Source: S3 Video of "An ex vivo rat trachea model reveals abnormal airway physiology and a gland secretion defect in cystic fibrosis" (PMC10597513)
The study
The authors cut open tracheae from adult wild-type and CFTR−/− Sprague-Dawley rats, pin them lumen-up on a gelatin sponge soaked in medium, keep them in culture, and examine the airway surface and its mucus by micro-optical coherence tomography (μOCT).

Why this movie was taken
It belongs to a series in which explanted tracheae were imaged repeatedly, at days 5, 9, 14 and 21; this one is labelled 14 days after explanting. The genotype of this trachea is not stated. It is a single greyscale panel, a cross-section through the airway wall. No dye or label is used: brightness is reflected light. The methods give 40 frames per second and 512 lines per frame, so 151 frames would be about 3.8 s if all were kept; the file itself carries no clock or scale bar. The paper uses such videos to view the epithelium, cilia, lamina propria and submucosa, and to measure cilia coverage and beat frequency.

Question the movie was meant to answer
What do the tissue layers and ciliary activity look like after 14 days in culture?

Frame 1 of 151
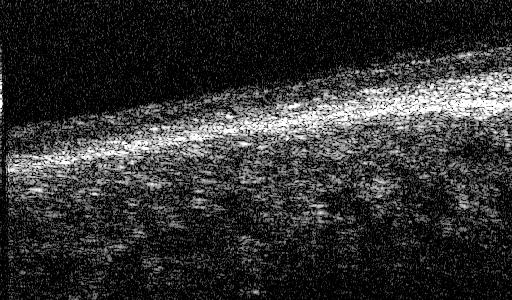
The rat trachea in this cross-section is still a layered airway wall after two weeks outside the animal. Its surface layer, thin and weakly scattering toward the dark lumen, forms an unbroken cover across the field. Beneath it runs a strongly reflecting band that is probably the basement membrane zone and lamina propria, where collagen and elastic fibres scatter light well. The patchy, dimmer tissue below is probably submucosa, though signal also fades with depth as light is lost.

In a living trachea, ciliated cells beat in a thin periciliary liquid, driven by dynein motors burning ATP, and sweep mucus from secretory cells and glands toward the larynx. CFTR passes chloride and bicarbonate, helping to hydrate the surface and let secreted mucins unfold. Without it, mucus can become sticky and slow to clear. This animal's genotype is not given, so I can't assign its condition to either state.

The question is whether the explant keeps its layers and its beating cilia. The layering is present now. Over the thinner lamina propria the surface layer itself has two tiers: a grainy outer one, which probably holds cilia and perhaps the apical cytoplasm, and a slightly darker inner one, probably the cell bodies. Over the thicker lamina propria a thin bright line marks the surface instead. One frame cannot separate cilia from speckle or show beating. No distinct mucus layer stands out above the epithelium.

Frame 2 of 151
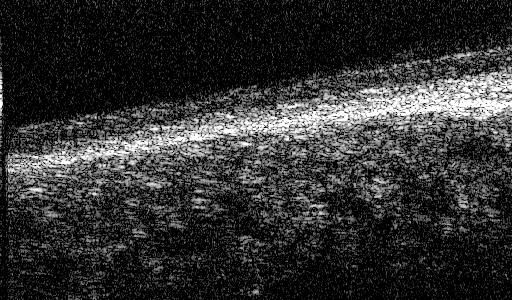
The airway wall holds still over this single-frame step, about 25 ms if every frame was kept. The compact scatterers in the lamina propria and probable submucosa keep their places, so the tissue isn't drifting or being tugged noticeably, and any ciliary motion should be easier to pick out against it. The epithelium also stays continuous and about as thick as before.

At its luminal edge, a few grains sharpen or brighten where the surface was dimmer. Beating cilia could do this: at the several to more than ten beats per second typical of mammalian trachea, 25 ms covers only part of a stroke, enough to move a cilium and change the light it returns. But fine grain also flickers elsewhere in the wall, so this change is no stronger than noise. Cilia would show themselves as brightness that rises and falls repeatedly in the same place along the surface, which two frames cannot establish.

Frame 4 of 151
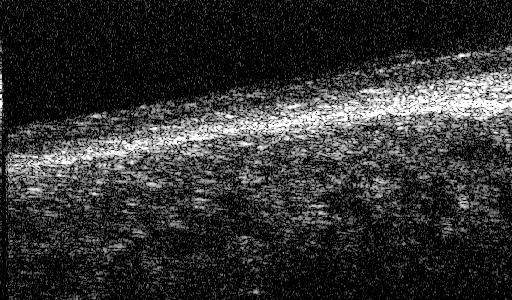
The luminal edge of the epithelium is now changing more than the tissue beneath it, which fits ciliary movement but doesn't yet prove it. Over these two steps, about 50 ms at full rate, several small bright points emerge along the surface, making a fairly even edge bumpier. One, toward the end where the lamina propria reflects most strongly, stands slightly above the neighbouring surface and lasts through two successive frames, so single-frame noise is a less likely cause. Deeper scatterers flicker in brightness but keep their places, so a shift of the whole wall does not explain it.

Cilia probably scatter more light when bundled or tilted favourably during a stroke, and 50 ms would be about half a cycle at 10 beats per second. Bits of mucus or debris riding on the surface could look the same. Cilia should dim and brighten again in place; drifting material should move along.

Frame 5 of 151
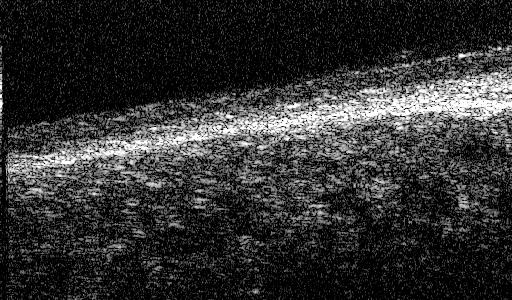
The surface epithelium is changing its light return within one step, about 25 ms at full rate, while the wall beneath it stays put, and this is the first hint of the dimming expected from cilia. Two bright points that had stood out on the luminal edge, toward the end where the lamina propria is thinner, fade or spread into broader, weaker patches. Scatterers in the probable submucosa directly below keep both position and shape, so neither tissue movement nor a general loss of signal explains the difference.

Cilia moving through a stroke could do this, probably by changing their tilt and bundling. A new patch near one faded point could instead be mucus sliding along the surface. Neither point has brightened again in place, so no beat cycle is shown.

The raised point noted earlier at the opposite end persists through another frame, which makes it more likely a clinging bit of mucus or debris than a rapidly beating tuft.

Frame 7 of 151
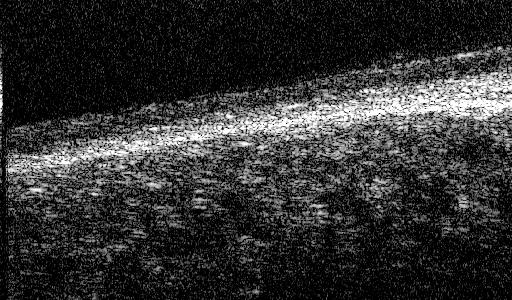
The epithelium still doesn't show a repeated ciliary beat, but its luminal edge keeps changing over these two steps, about 50 ms at full rate. The raised point near the end where the lamina propria is thickest loses its compact brightness and leaves only faint grain. That weakens my earlier reading of it as clinging mucus or debris: a ciliary tuft changing tilt, or material leaving the imaged plane, could also dim this way. A neighbouring bright streak on the surface stays in place throughout, so it is probably a steadier reflector, perhaps apical membrane or a little attached mucus.

The submucosa probably isn't being pulled, because its main scatterers keep their positions. Yet fine grain also changes within the epithelium and deeper wall, making noise or a slight shift of the imaged plane plausible too. Only recurring brightness at fixed sites along the surface would settle whether the cilia are beating.

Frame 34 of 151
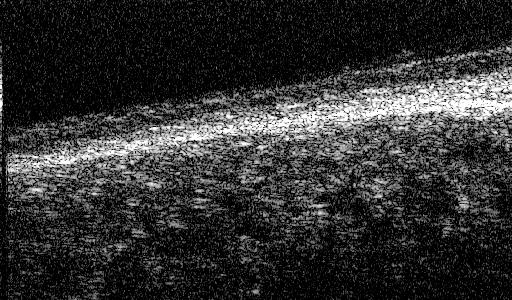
The airway surface now gives its best evidence so far for beating cilia, while the wall beneath keeps its state across this interval, about 0.7 s at full rate. The bright luminal streak over the thickest lamina propria has lost its compact brightness; in the last 150 ms or so it was weak, brightened for several frames, then faded again in the same place. That corrects my earlier reading of it as a steady reflector. It was not alone: over the interval the streak brightened about four times in place, roughly every 6 to 8 frames.

Return in place fits ciliary tufts changing tilt through their strokes better than drifting mucus. The spacing suggests roughly 5 to 6 beats per second, though so few cycles at one site can't yet exclude speckle.

A small raised patch also stands out again nearby, about where the earlier one faded. It comes and goes without a clear rhythm, so a wisp of mucus or debris held above the cells remains as likely as a tuft.

The surface layer remains continuous, deeper scatterers hold position, and no distinct mucus layer has gathered on the surface.

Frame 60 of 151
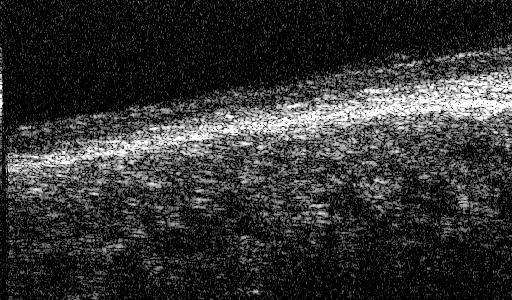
The tissue layers keep their state over this interval, about 0.65 s at full rate, while the luminal surface goes on fluctuating with a rhythm, which strengthens the case for ciliary beating. Over the thickest lamina propria, the surface streak was faint about 150 ms ago, brightened for two or three frames, then weakened again at the same site. Taken with its earlier cycles, this repeats at about 6 per second, which is hard to explain by mucus sliding past. Dynein-driven tufts tilting through their strokes probably alter how much light they return. In the middle of the interval the streak's swings were smaller, so its signal is not equally clear throughout.

Toward the thinner lamina propria, a patch within the outer part of the surface layer also brightened in place about every 6 to 7 frames, and is bright again now. The matching pace at two separated sites makes beating at that end likely too, although speckle could still contribute to any single flash.

The surface layer remains continuous, scatterers in the probable submucosa stay put, and no distinct mucus layer has built up.

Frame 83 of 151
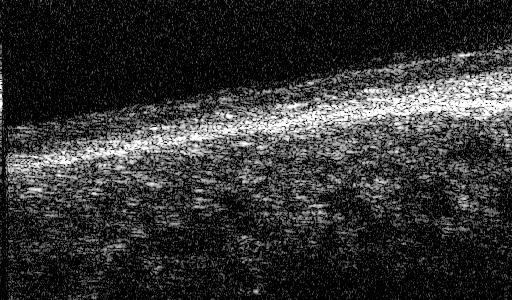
The airway wall keeps its layers across this interval, about 0.6 s at full rate, and its surface keeps beating toward both ends. Over the thickest lamina propria, the luminal streak is fairly bright about 125 ms before this moment, weakens briefly, then is compact and bright again now in the same place. Over the movie so far it recurs at about 6 per second.

Toward the thinner lamina propria, the patch in the outer part of the surface layer is fading now, but it has brightened about every 6 to 7 frames through the interval, again about 6 per second. A rhythm kept for this many cycles stands well above the flicker of the empty lumen, so speckle alone is no longer a good explanation. Ciliary tufts changing tilt with each stroke probably account for it. The two ends do not peak together, as expected of separate tufts beating on their own phase.

The raised patch near the streak shows only briefly and keeps no clear rhythm, so it may be a wisp of mucus or debris. The surface layer remains continuous, scatterers in the probable submucosa hold position, and no distinct mucus layer appears.

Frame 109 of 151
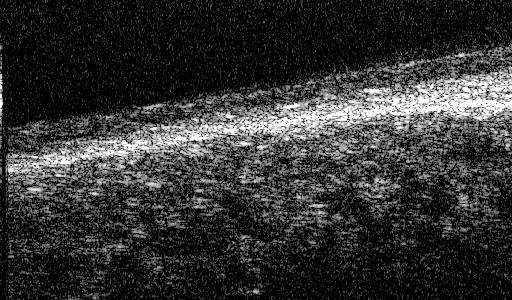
The explant keeps the same state over this interval, about 0.65 s at full rate: an unbroken surface layer lies over a dense lamina propria, and its cilia probably keep beating at an even pace. Over the thickest lamina propria, the surface streak is bright about 100 ms before this moment, weakens for about two frames, then partly recovers in place. Its bright phases come about every 7 frames through the interval, so the rhythm of roughly 6 beats per second holds.

Toward the thinner lamina propria, the patch in the outer part of the surface layer is at its clearest so far, brightening for a few frames and fading again every 6 to 7 frames. Other points along that end fluctuate at similar rates, so the activity is not confined to one tuft. A short streak that appears on the surface there only now is, by itself, no better than speckle.

Scatterers in the probable submucosa hold their places, so the wall isn't shifting noticeably. No distinct mucus layer or travelling clump appears, leaving mucus transport untested here.

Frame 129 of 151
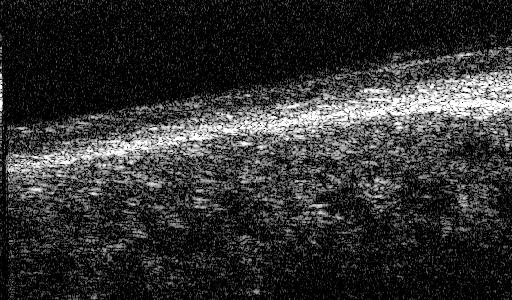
The explant keeps its state over this interval, about 0.5 s at full rate, and its surface goes on beating toward the thinner lamina propria. There, the short surface streak from the previous note has gone. In the last 150 ms, other streaks were weak, brightened for about three frames and then partly faded, and a few points near the luminal edge remain. At the site that has been keeping time, brightness again recurs every 6 to 7 frames, about 6 per second. Scatterers in the probable submucosa below keep position and shape, so the change belongs to the surface layer and not to movement of the wall.

Ciliary tufts changing tilt probably explain it. Some of the rhythmic streaks lie slightly below the luminal edge, either because cilia fill the outer part of this layer or because their beating jostles the apical cytoplasm. Individual streaks that do not recur may still be speckle.

Over the thickest lamina propria, the surface streak and the raised patch are again visible in their usual places. The streak's swings are less tidy during this interval, though its average pace is unchanged. No mucus layer has gathered.

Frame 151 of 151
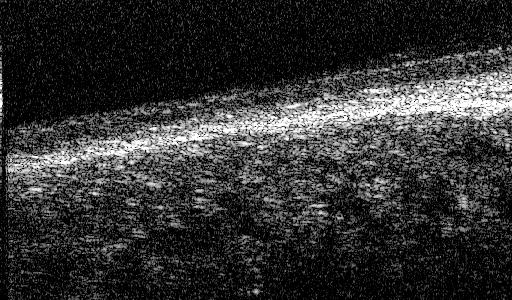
The explant ends the recording as a layered airway wall whose surface is very probably still beating after two weeks in culture. Over this last interval, about 0.55 s at full rate, the surface streak over the thickest lamina propria stays bright for about four frames, then weakens over the final 75 ms, a fall in step with its earlier cycles of about 7 frames. Over the whole recording it keeps close to 6 cycles per second. This fits ciliary tufts tilting through their strokes.

Toward the thinner lamina propria, many streaks in and on the surface layer last a single frame and shift from place to place, as speckle or out-of-phase tufts would. Beneath that restless pattern the patch followed before still brightens every 6 to 7 frames, so beating at that end stands.

The raised patch beside the streak flashes briefly but has no beat of its own. It has stayed in nearly the same place just above the cells since the start, so it is probably a wisp of mucus or debris, though a tuft beating out of rhythm is possible.

Submucosal scatterers hold position and no mucus layer has formed. Neither full ciliary coverage, mucus transport nor genotype can be judged from this.

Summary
The explanted airway wall kept its layers throughout the recording (about 3.8 s if every frame was kept), while its surface beat with a steady rhythm at sites toward both ends. Tracheal cilia move by dynein-driven bending, and each stroke probably changes how much light a tuft returns. Early frames (1–7, the first 150 ms) showed only ambiguous surface flicker. By frame 34 (about 0.8 s), the streak over the thickest lamina propria had faded and returned several times in place. Over the whole movie it cycles at about 6.0 per second.

The kymograph, through the surface toward the thinner lamina propria, shows the same. Bright patches recur there every 6–7 frames, start to finish, at about 6.1 per second. Other points along that end cycle at about 5.5 to 7.4 per second. The empty lumen shows no comparable rhythm, which makes speckle alone unlikely, and differing local rates argue against shaking of the whole sample. The wall beneath shifts by well under one image point. The rhythm lies in the outer part of what I called epithelium, so that layer probably includes cilia. No distinct mucus layer formed. A small faint patch held just above the surface near the thick end has no beat and is probably mucus or debris.

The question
The movie answers partly. For the tissue, it is fairly clear: a continuous surface layer, a dense lamina propria and probable submucosa persist from frame 1 to frame 151, although fine cell structure, glands and cell viability can't be resolved. For cilia, no single frame shows beating, but rhythmic activity recurs at several sites over the thinner lamina propria and at one clear site over the thickest, at about 6 beats per second if the 40 frames per second rate holds. Between them the surface rhythm is weak or absent in this plane. Full ciliary coverage, mucus transport and change since day 5 can't be judged from this one movie. Nor can genotype: in earlier work on excised rat tracheae, beat frequency did not differ between wild-type and CFTR−/− animals (PMC3946746).

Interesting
1. The beat at the kymograph site barely changes pace over more than 20 cycles, about 6.2 per second in both halves of the movie. The tuft probably has stable ATP supply and dynein control after 14 days. I'm fairly confident of the rhythm, less of its exact rate. Longer recordings at controlled temperature, with and without added ATP, would test how uniform and responsive it is.

2. The regular signal is strongest in the inner part of the fluctuating layer, while its outer part flickers less evenly. Cilia might return most light when bent low in recovery, or might jostle the apical membrane. This is a guess, and it rests on one site. High-speed side-view microscopy of the same tissue, or μOCT before and after stopping dynein, would separate these.

3. The dense lamina propria thickens by more than half toward one end. This could be normal anatomy, an oblique section or matrix remodelling in culture. The difference is clear, its cause unknown. Collagen-stained sections of the imaged region, compared with fresh trachea, would distinguish them.

